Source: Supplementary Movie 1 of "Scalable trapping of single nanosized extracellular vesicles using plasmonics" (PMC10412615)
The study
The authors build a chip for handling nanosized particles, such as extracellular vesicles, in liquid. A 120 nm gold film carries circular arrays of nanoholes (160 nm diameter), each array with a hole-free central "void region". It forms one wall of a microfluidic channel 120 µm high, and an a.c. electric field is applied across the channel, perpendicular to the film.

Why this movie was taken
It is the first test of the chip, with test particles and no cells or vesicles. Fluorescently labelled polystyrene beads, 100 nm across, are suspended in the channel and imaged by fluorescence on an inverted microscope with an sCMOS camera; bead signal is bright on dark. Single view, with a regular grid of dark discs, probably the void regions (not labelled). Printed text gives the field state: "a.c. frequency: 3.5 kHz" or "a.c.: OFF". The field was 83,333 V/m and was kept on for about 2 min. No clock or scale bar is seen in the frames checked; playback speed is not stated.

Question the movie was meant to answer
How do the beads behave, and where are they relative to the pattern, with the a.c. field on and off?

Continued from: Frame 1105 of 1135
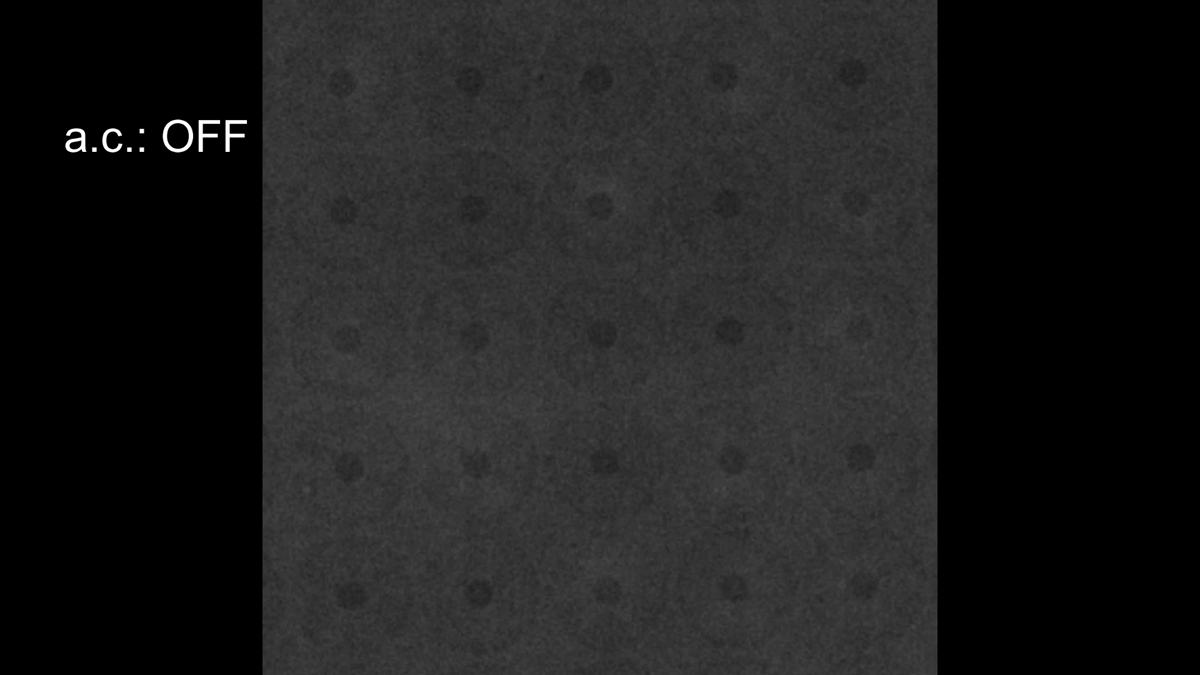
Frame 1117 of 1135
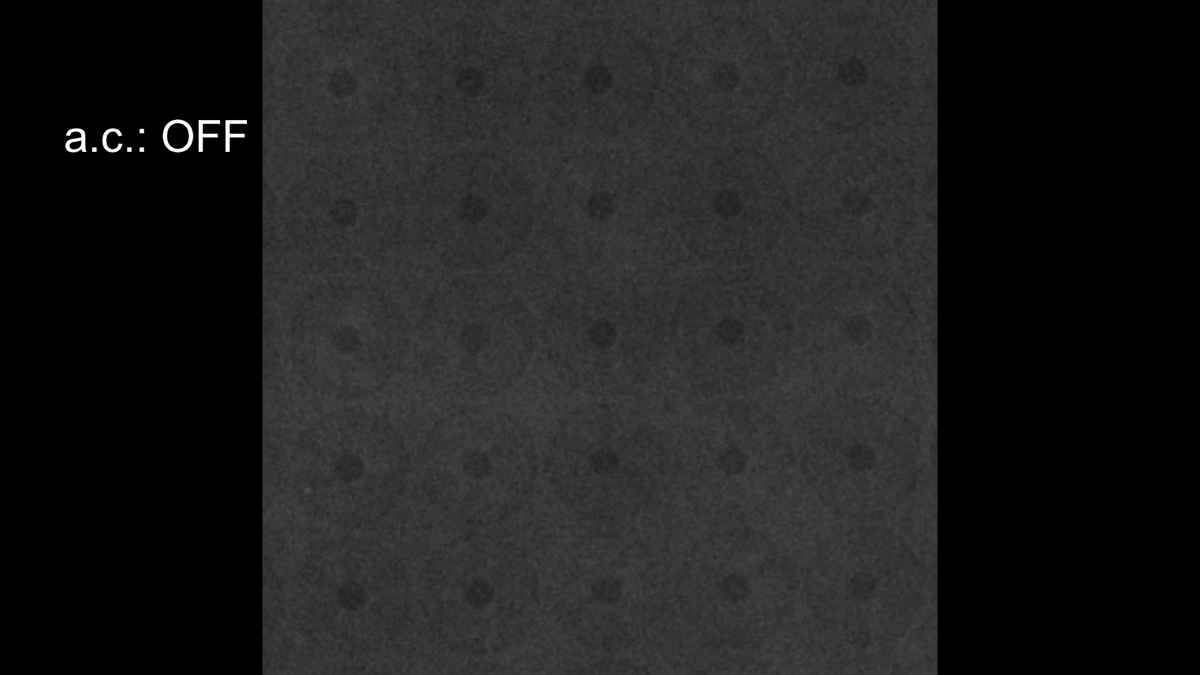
The released beads continue to spread, and their light is now more a general haze than a set of patches. The patch above the third void of the second row has gone and that void is crisp and dark again, while the right-hand void of the middle row regains contrast. The fourth void of the top row instead turns paler, and a weak glow appears above the first void of the middle row. These opposite changes again fit independent Brownian wandering, sideways and in depth, rather than a shared flow or recapture.

The haze between the middle and fourth rows falls by about half in a single step but stays above its earlier level, as expected if a few defocused beads there moved sideways or farther from focus. The once-filled voids are still clearly paler on average than the never-filled ones, so the beads have not all gone far. No void regains a compact spot, so without the field the arrays show no sign of collecting beads.

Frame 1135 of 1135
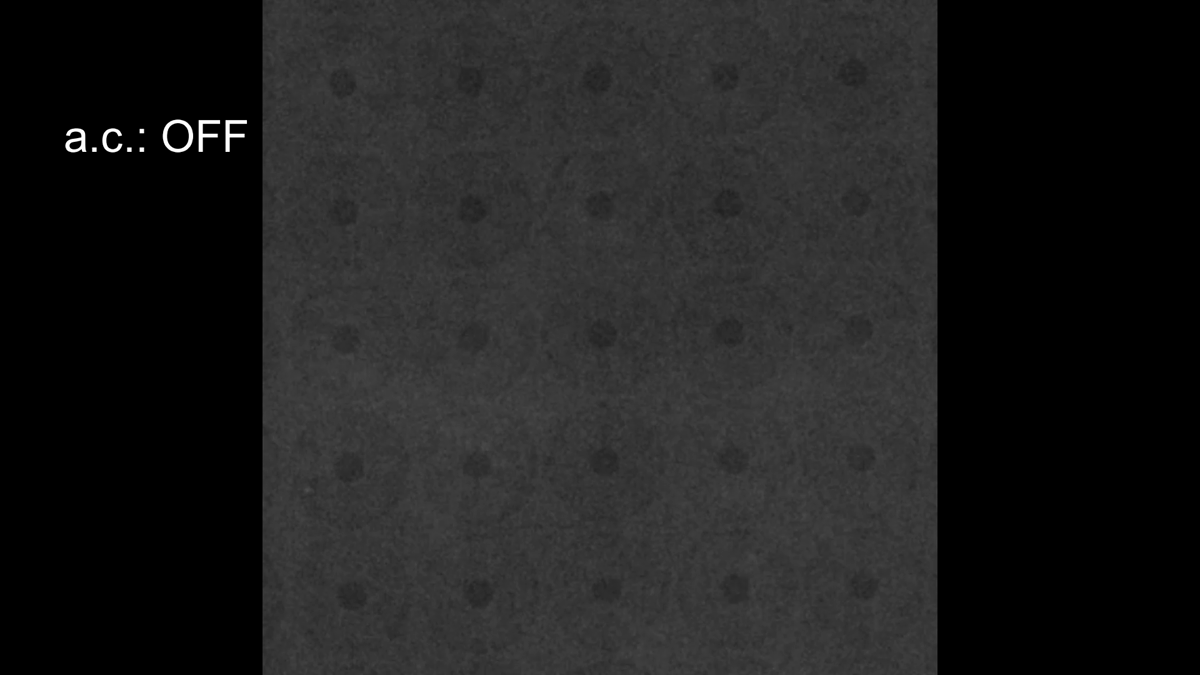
The released beads have lost their trapped positions completely, but they have not yet mixed evenly through the liquid. The fourth void of the top row regains much of its dark disc, and the fourth void of the bottom row and the right-hand void of the second row pale midway and then darken again, as expected if defocused beads wander past by chance. All 25 discs are visible, yet the 15 once-filled voids remain paler on average than the ten that never filled. The haze between the middle and fourth rows strengthens again to well above its level under the field, so bead light is a better explanation than a fixed uneven background. Brightness also rises more weakly across the rest of the field, which fits bead light spreading toward other arrays, though a background drift cannot be excluded. The fourth-row speck has outlasted the release, as an adhered bead or defect would.

Taken together, the field drew beads to the void centres and held 15 voids occupied, and removing it let them disperse. Capture was therefore reversible and field-dependent. Converging electro-osmotic flow plus a pull toward the gold remains the probable mechanism, but this movie cannot separate the two contributions.

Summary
The perforated gold film acts as a set of separate traps that work only while the a.c. field is on. No clock is visible; if the field was on for about 2 min, each fresh image covers about 0.3 s. At frame 1 no beads are gathered. By frame 91 five of the 25 voids hold beads, and by frame 202, about 6 s in, fifteen do, with incoming beads approaching their voids from different sides and the late ones clearly slowing as they close in. Converging a.c. electro-osmotic flow probably carries them in, and an added pull toward the gold probably stops the upward return flow from lifting them away. The last arrival is centred by about frame 213. All 15 voids then stay occupied to frame 955, at fivefold playback, without loss, further capture or bleaching. The held beads jiggle by about 6% of the void radius, more than fixed features do, so they sit in soft traps rather than stuck to the film. The field is marked off just before frame 958. By frame 1006, about 1.5 s later, every compact spot has gone, at staggered times, leaving defocused patches that wander in unrelated directions, as in Brownian motion. By frame 1135 no bead is held and the light has spread broadly, but the once-filled voids are still paler than the others, so dispersal is incomplete.

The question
With the field on, beads travel to the hole-free void regions and stay near their centres (frames 91–202 for arrival, 346–955 for holding). With it off, they leave and diffuse away without being recaptured (958–1006 for release, 1057 and 1135 for dispersal). The movie answers clearly where the beads are and shows that capture is reversible. It answers only partly how they are held: flow is not imaged directly, height above the film is not measured, and only one frequency and one on–off cycle are shown. A related chip from later work is explained in the same terms, with in-plane flow converging on a stagnation zone and an image-charge attraction balancing the vertical flow [PMC13002945]. The discs are unlabelled, but their dark centres and surrounding rings support reading them as voids.

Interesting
1. Ten voids never fill, yet no filled void holds two beads: the 15 spots match in total light to about 3%, whereas a doubly filled trap in the study's second movie is close to twice as bright. Fifteen beads landing independently among 25 voids would avoid sharing less than 1% of the time. Either a trapped bead discourages a second, as the study reports at 3.5 kHz, or sparse beads each went to the nearest array. No bead is seen being turned away here, so this movie does not decide. The study's concentration series, in which more voids fill as bead concentration rises, supports limited supply as the reason for the empty ones.

2. Release is staggered over about 1.5 s after a common switch-off, and the lingering beads keep jiggling as if still trapped. The stagger is clear and not frozen video, but its cause is not: the field or flow may end slightly after the caption, or weak contact may delay some beads, which would matter for recovering vesicles intact. A recorded switch signal, faster imaging, repeated cycles and passivated gold would separate these.

3. The bead jiggle is alike in all 15 voids, so the traps have nearly the same stiffness, and with a scale bar it could be turned into a trap strength. Approach speeds differ severalfold between beads at similar distances, perhaps because they travel at different heights. Three-dimensional tracking of beads of several sizes would help: dielectrophoresis should depend strongly on size, flow much less. Vesicles should also be tested, because their membranes polarize differently from polystyrene.

